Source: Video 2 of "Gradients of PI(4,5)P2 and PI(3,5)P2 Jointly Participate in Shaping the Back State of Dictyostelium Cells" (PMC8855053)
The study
The authors screened pleckstrin homology (PH) domain-containing proteins of unknown function in Dictyostelium, tagging them with GFP to look for ones with an asymmetric distribution in the cell. They then studied one of these, Teep1, asking how its localization is controlled and what it does in polarity and migration.

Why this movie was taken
It is part of the basic description of where Teep1 is found, here in differentiated wild-type (WT) cells moving in a cAMP gradient. Cells in development buffer were exposed to a micropipette filled with 1 µM cAMP, a chemoattractant. Green is Teep1-GFP, the only channel shown. Single panel; no pipette label is visible in the first and last frames, so the direction of the source is not certain from them. Fluorescence images 15 s apart, 11 frames; printed clock (min:s) runs from 00:00 to 02:30. Scale bar 5 µm.

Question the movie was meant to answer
How is Teep1-GFP distributed within differentiated cells as they migrate in a cAMP gradient, and does the distribution change over time?

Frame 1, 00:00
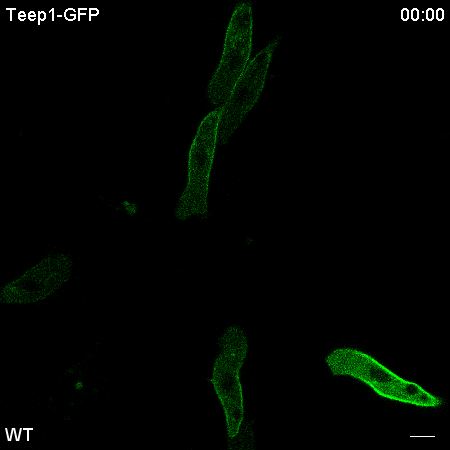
These are developed Dictyostelium amoebae, which sense cAMP through G-protein-coupled receptors spread fairly evenly around the membrane. In such cells, a shallow gradient is known to be converted into a sharp polarity: Ras, PI3K and PIP3 drive actin polymerization at the front, while PTEN, PI(4,5)P2-rich membrane and myosin II hold the sides and rear. Many PH-domain proteins bind phosphoinositides, so Teep1-GFP could join either membrane domain, and the movie tests which one it follows as cells migrate.

The cells are already polarized, being elongated with one broad end and one tapered end. Teep1 lines the membrane along the flanks and tapered end, most clearly in the strongly expressing cell, and this rim fades out at the broad, blunt end, where only cytosolic signal remains. The dark rounded areas inside are probably the nucleus and vacuoles that exclude the protein. Brightness differs between cells, probably through expression level, yet the pattern recurs in most of them.

The broad ends of the surrounding cells point toward a common central region, so I suspect the cAMP source lies there and that these ends are fronts. That would make Teep1 a side-and-rear protein, but a single frame cannot show direction of travel; movement must confirm it.

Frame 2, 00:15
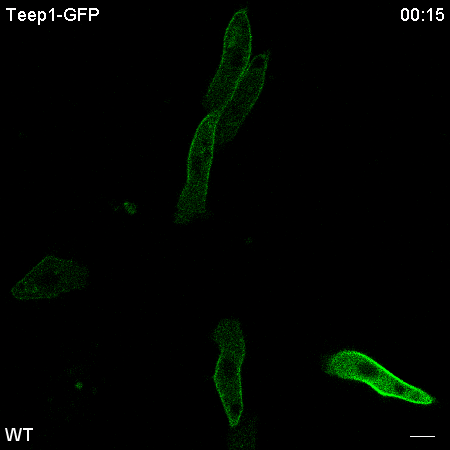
The cells are crawling broad end first, so the tapered ends are rears and Teep1 is a side-and-rear protein, as suspected. The left-hand cell extends its front by about 3 µm while its tail is drawn in, and the lower cell and the upper group also bring up their tails toward the central region. Advances of roughly 1–3 µm in 15 s fit normal amoeboid chemotaxis, in which actin polymerization pushes the front and myosin II is known to retract the rear.

The strongly expressing cell puts out a faint, ragged protrusion with no Teep1 rim, while the rim persists along its flanks and around its retracting tail. New front membrane therefore does not visibly recruit Teep1, perhaps because front signalling removes the lipid or partner it binds. A thin front sloping out of focus could also weaken a rim there, but the same gap recurs in several cells.

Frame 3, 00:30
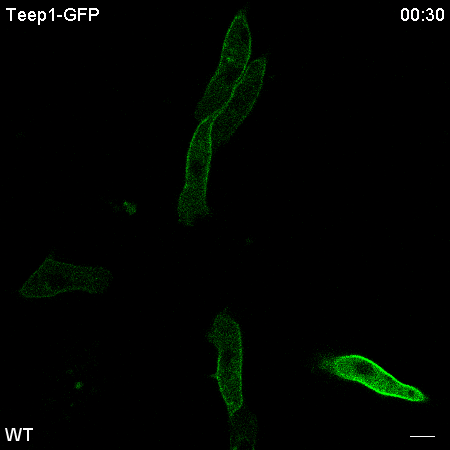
The cells keep advancing by front extension and tail retraction, and Teep1 stays on the sides and rear. The left cell lengthens because its front gains about 4 µm while its tail moves about 2 µm. Its new lobe is filled with cytosolic Teep1 but has only a faint margin, so protein can enter the front without visibly concentrating on its membrane.

In the strongly expressing cell, the protrusion narrows to a diffuse extension only about a third as bright as the cell body's cytosol, and the cell's area in the optical section falls by about a tenth. The front has therefore probably lifted largely out of the imaged plane, so its missing rim says little about Teep1. The rim now closes round the shoulders beside its base, where it was weaker 15 s ago. Teep1 may have rejoined flanking membrane as front activity became confined, but the section could simply pass beneath a raised front, where the body has a closed outline.

The lower cell draws in its tail by 2–3 µm, with a follower close behind; the leading cell of the upper group mainly reshapes its front.

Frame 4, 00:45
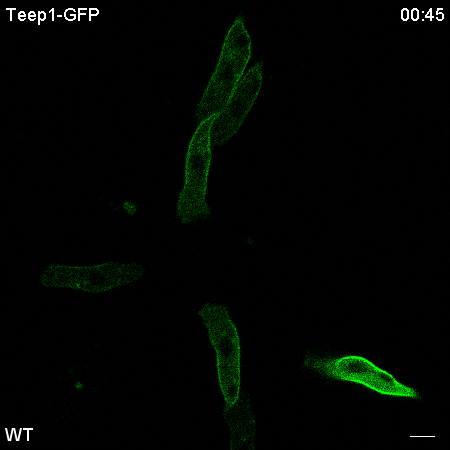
The left cell surges: its front gains 6–7 µm while its tail comes up about 4 µm, and its angular body straightens into a slim column aimed at the central region. Even in this fast phase, the new front carries only diffuse Teep1, while a thin rim persists along the flanks. Teep1's exclusion from the front therefore keeps pace with rapid advance, suggesting continuous exchange between membrane and cytosol rather than a fixed coat.

The lower cell spreads and turns its front without a visible rim, while Teep1 clearly outlines its flank and retracting tail. The strongly expressing cell pushes its dim extension 2–3 µm farther and draws in its tail by about 2 µm. The extension still has only about 30% of the body's cytosolic signal and the cell's area in the section is at its smallest, so this front probably remains raised out of the plane. The rim ending at its base cannot yet show whether the shoulders have become side membrane.

The upper leader's front stalls while its followers' tails creep forward by about 1 µm. Teep1 stays on its sides and rear, so this pattern does not visibly require net advance.

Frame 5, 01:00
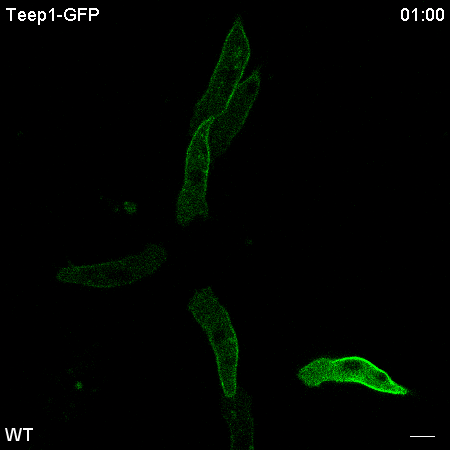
The strongly expressing cell now gives the clearest test so far of Teep1's exclusion from the front. Its dim extension has become a broad, sharply bounded lobe filled with cytosolic Teep1 at about 80% of the body's level, yet the lobe's margin has no rim. On the flanks, the bright rim stops near the lobe's base and continues to the tail. Poor focus therefore no longer explains the gap: Teep1 is available in the front cytoplasm but does not concentrate on that membrane, probably because its binding lipid or partner is scarce there. The rim that closed round the shoulders has opened where the lobe joins the body, as expected if the front has come back into the section.

The left cell gains another 5–6 µm and bends its front toward the upper leader's, while its tail advances about 3 µm. The lower cell's front advances about 3–4 µm, also without a rim. The upper leader stays nearly in place with a notched front, still keeping Teep1 on its sides and rear.

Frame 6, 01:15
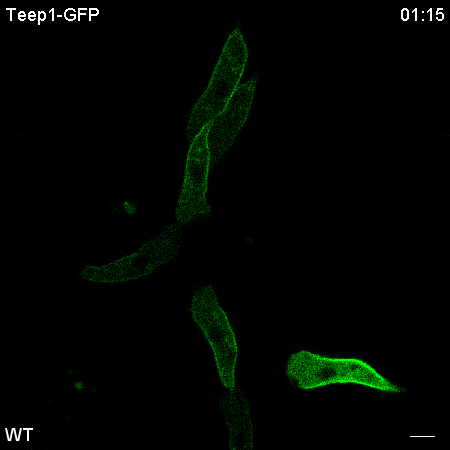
The strongly expressing cell turns former front membrane into flank, and Teep1 appears there within 15 s. Its lobe spreads wider and advances about 2 µm while the tail comes up a similar distance. Along one side, the Teep1 rim now runs almost to the lobe's corner, about 6 µm beyond where it faded before, and on the other side it gains 3–4 µm, while the leading edge stays bare despite plentiful cytosolic protein. Probably, as protrusion ends along the sides, the membrane regains the lipid or partner Teep1 binds, and protein joins from the cytosol; forward sliding of already coated membrane could also contribute.

The left cell moves its front and tail about 5 µm each, so it travels without much lengthening, and its rimless front reaches the upper leader's front. The lower cell's front nearly stalls while its tail draws in about 2 µm, shortening the cell. Its flanks keep their rim and its front stays bare, so Teep1's absence there does not require fast advance.

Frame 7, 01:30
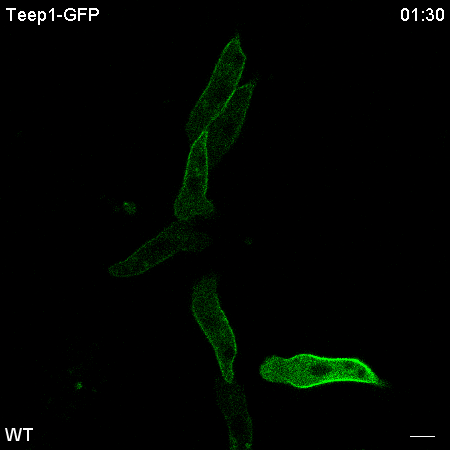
The strongly expressing cell renews its front, and membrane from the previous front becomes Teep1-coated flank. A rounded lobe grows out of the old one, advancing about 5 µm while the tail draws in about 3 µm. The new lobe is full of cytosolic Teep1 but has no clear rim. Behind it, the old lobe's margins form two bulging shoulders, both now brightly lined. One was only faintly edged 15 s ago and brightened in nearly the same place on the substrate, so forward carriage of coated membrane is a less likely explanation than local recruitment. Probably front signalling narrows to the new lobe, and the membrane left beside it regains Teep1's binding lipid or partner.

The left cell, blocked or distracted at the upper leader's front, sends a second lobe sideways by about 6 µm, without a visible rim, while its tail advances similarly. The lower cell gains about 2 µm, and Teep1 still outlines its narrowing tail.

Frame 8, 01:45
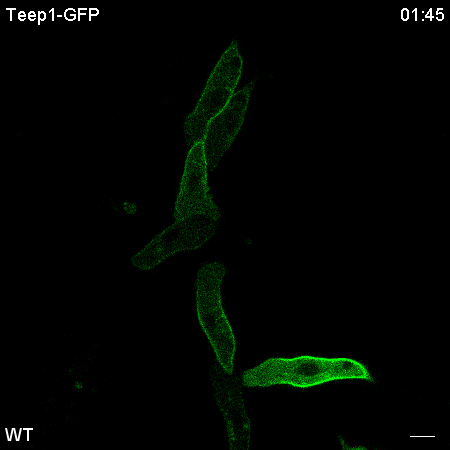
The strongly expressing cell again converts front margin into Teep1-coated flank. Its front advances about 3–4 µm and its tail about 3 µm, yet the two lined shoulders stay almost where they were on the substrate and so become mid-body flanks. Ahead of both shoulders, Teep1 now edges about 3 µm of margin that was bare lobe 15 s ago. The new tip, angled to one side, has only cytosolic signal. With the shoulders and the newly coated margin barely moving, this again favours local recruitment over forward carriage, probably as front signalling narrows to the tip.

The left cell's two lobes merge into one broad front pressed against or overlapping the upper leader's front, while its tail advances about 5 µm. No bright Teep1 line marks most of this front-to-front contact, whereas the flank-to-flank contact between the followers has one, about as bright as their two free flank rims added together. Each cell therefore seems to bring its own side-type rim to the contact, so membrane domain rather than contact seems to set Teep1 binding. The lower cell moves about 2–3 µm with its pattern unchanged.

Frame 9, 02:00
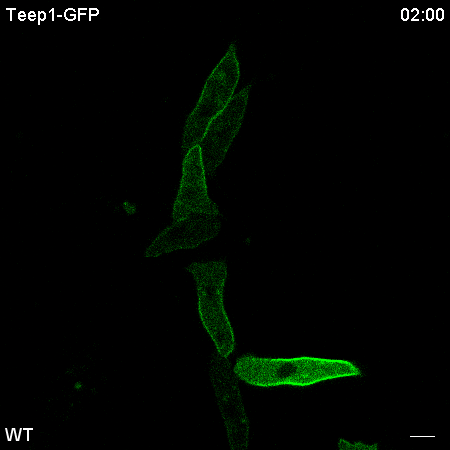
The strongly expressing cell broadens its front, which begins to swing to a new side. Its narrow tip becomes a rounded lobe, bulging on the side the tip had angled away from. The bulge is rich in cytosolic Teep1 and has no clear rim; it grows from margin of the previous front that was already essentially bare, so Teep1 need not have been released for it to form. On the opposite side, the Teep1 rim now runs 4–5 µm farther forward, almost to the lobe. The older shoulders barely move on the substrate, which again fits local recruitment. Probably front signalling shifts across the existing front, allowing binding on the side where it falls. The lobe gains only about 2 µm and meets the dim follower, near the lower cell's tail; contact or cAMP from neighbours could be steering it.

The lower cell's front spreads sideways while its Teep1-lined tail draws in about 3 µm. The left cell also shortens, its front stalled against the upper leader. Rear retraction thus continues without front advance.

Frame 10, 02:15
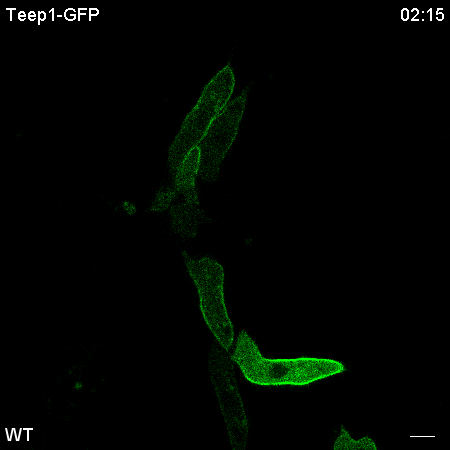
The strongly expressing cell completes the turn it had begun: the bulge of 15 s ago grows into a lobe about 5 µm long, angled sharply from the body, while the tail draws in about 3 µm. The new lobe is rich in cytosolic Teep1 but has no clear rim, and it comes from front margin that was already bare, so the cell turns by re-aiming an existing front rather than by clearing a lined side. The bright rim reaches the bend along the inner flank and also extends 3–4 µm along the outer side. The lobe runs beside the lower cell's tail and points toward the suspected source. In streaming Dictyostelium, cells release cAMP rearward [PMC9344532], so either cue could guide it.

The lower cell advances only slightly, but Teep1 spreads about 4 µm forward along one flank to the corner of its front, where the margin was bare 15 s ago, and less far on the other. Its front edge remains unlined, so this cell too converts front margin into side. A cell entering nearby has a two-lobed front without a clear rim. The left cell and upper leader become dim and overlap, probably partly out of focus, so their fronts cannot be traced reliably; the leader's tail keeps its rim. One follower's rimmed rear retracts about 4 µm.

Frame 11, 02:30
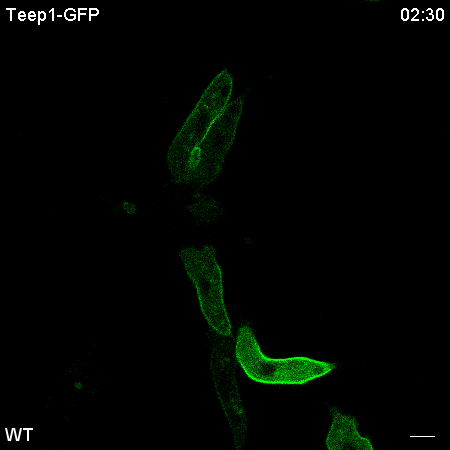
The strongly expressing cell consolidates its turn, and Teep1 rebuilds a side on both faces of the new lobe's base. The bare corner left by its previous front rounds off, and on this outer bend a clear rim runs 3–4 µm farther, thinning out beyond. On the inner bend it also reaches about 3 µm farther along the lobe. The lobe advances only 1–2 µm and its tip stays rimless and faint-edged, while the tail draws in about 2 µm. Because the outer bend barely moves on the substrate, local recruitment again fits best, probably as front signalling retreats to the tip.

The lower cell's front splits into two rimless lobes and gains 2–3 µm, while its Teep1-lined tail shortens by about 3 µm. The cell entering nearby advances about 4 µm from one of its two lobes, whose ragged front stays bare; Teep1 now lines the other, which has stopped advancing and become flank. The upper leader's tail tip stays in place while the outline ahead of it shrinks to a small rimmed oval between the followers, so this cell is mainly leaving the section rather than retracting. Only a dim patch remains where it met the left cell; cells may be climbing over each other or toward a raised source here.

Across the movie, Teep1 consistently marks sides and rear, and its boundary is redrawn within about 15 s as fronts move. Which lipid or partner sets that boundary cannot be read from Teep1 alone.

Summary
Polarized, cAMP-responsive amoebae keep Teep1 on the membrane of their sides and rear, and leave it off the front. At 00:00 it lines flanks and tapered ends. By 00:15 the broad, unlined ends are leading, so the tapered ends are rears. In other work on these cells, PIP3 marks the front and PTEN the rear, each excluding the other [PMC6203803], so Teep1 follows the second domain.

The pattern holds as the left cell surges (00:45) and as the upper leader's front stalls. The strongly expressing cell shows the boundary moving. Its raised front is mostly out of the plane at 00:30 and 00:45, but the lobe at 01:00 is full of cytosolic Teep1, has no rim, and is in focus. From 01:15 to 01:45, membrane left behind by older lobes gains a rim about twice as bright as the cytosol. At 02:00 the already bare front bulges to a new side, and by 02:15 that bulge is a new front; no lined side visibly clears first. At 02:30 both bends at its base are lined again. The lower cell (02:15) and the entering cell (02:30) also gain rims on former front margin. Teep1 probably exchanges between cytosol and membrane, with front signalling locally preventing binding.

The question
Teep1-GFP is enriched on lateral and rear membrane, depleted from the leading edge, and also present in the cytosol. This polarity persists throughout, but its boundary is redrawn as fronts form, narrow and turn. The movie answers the distribution question clearly: 00:00 to 00:15 links the pattern to direction, 01:00 shows a bare front with ample cytosolic Teep1, and 01:15 to 02:30 shows redistribution. It answers only partly whether the external gradient directs this, because no pipette is visible and the source is inferred from converging cells. Recruitment to former front membrane is seen directly; release from lined membrane is not. The binding partner and Teep1's function are not tested here.

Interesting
1. Abandoned front membrane gains Teep1 within about 15 s while barely moving on the substrate (01:30, 01:45), with similar conversions in two other cells (02:15, 02:30). This suggests local recruitment from the cytosol. I am fairly confident, though focus changes and membrane flow could contribute. FRAP and faster imaging with front markers (Ras-GTP, PIP3) and PTEN would test the mechanism and order of events.

2. Release can be fast elsewhere: in the study's uniform-cAMP recordings (Videos S3 and S4), Teep1 leaves most of the membrane within 6 s and returns over roughly 20–30 s. This also happens in a rounded, latrunculin-treated cell, so it does not need actin-driven protrusion or shape change. Local receptor signalling is thus a plausible reason for the bare front here. Confidence is moderate, with one example cell in each. Imaging Teep1 with a Ras or PIP3 sensor as new fronts form would test it.

3. The followers' flank contact carries a bright Teep1 line, while most of the front contact at 01:45 does not. The line is about as bright as two free flank rims added together, so it probably needs no enrichment by contact, and membrane identity seems to decide. Confidence is moderate; pairing expressing with unlabelled cells would test this.

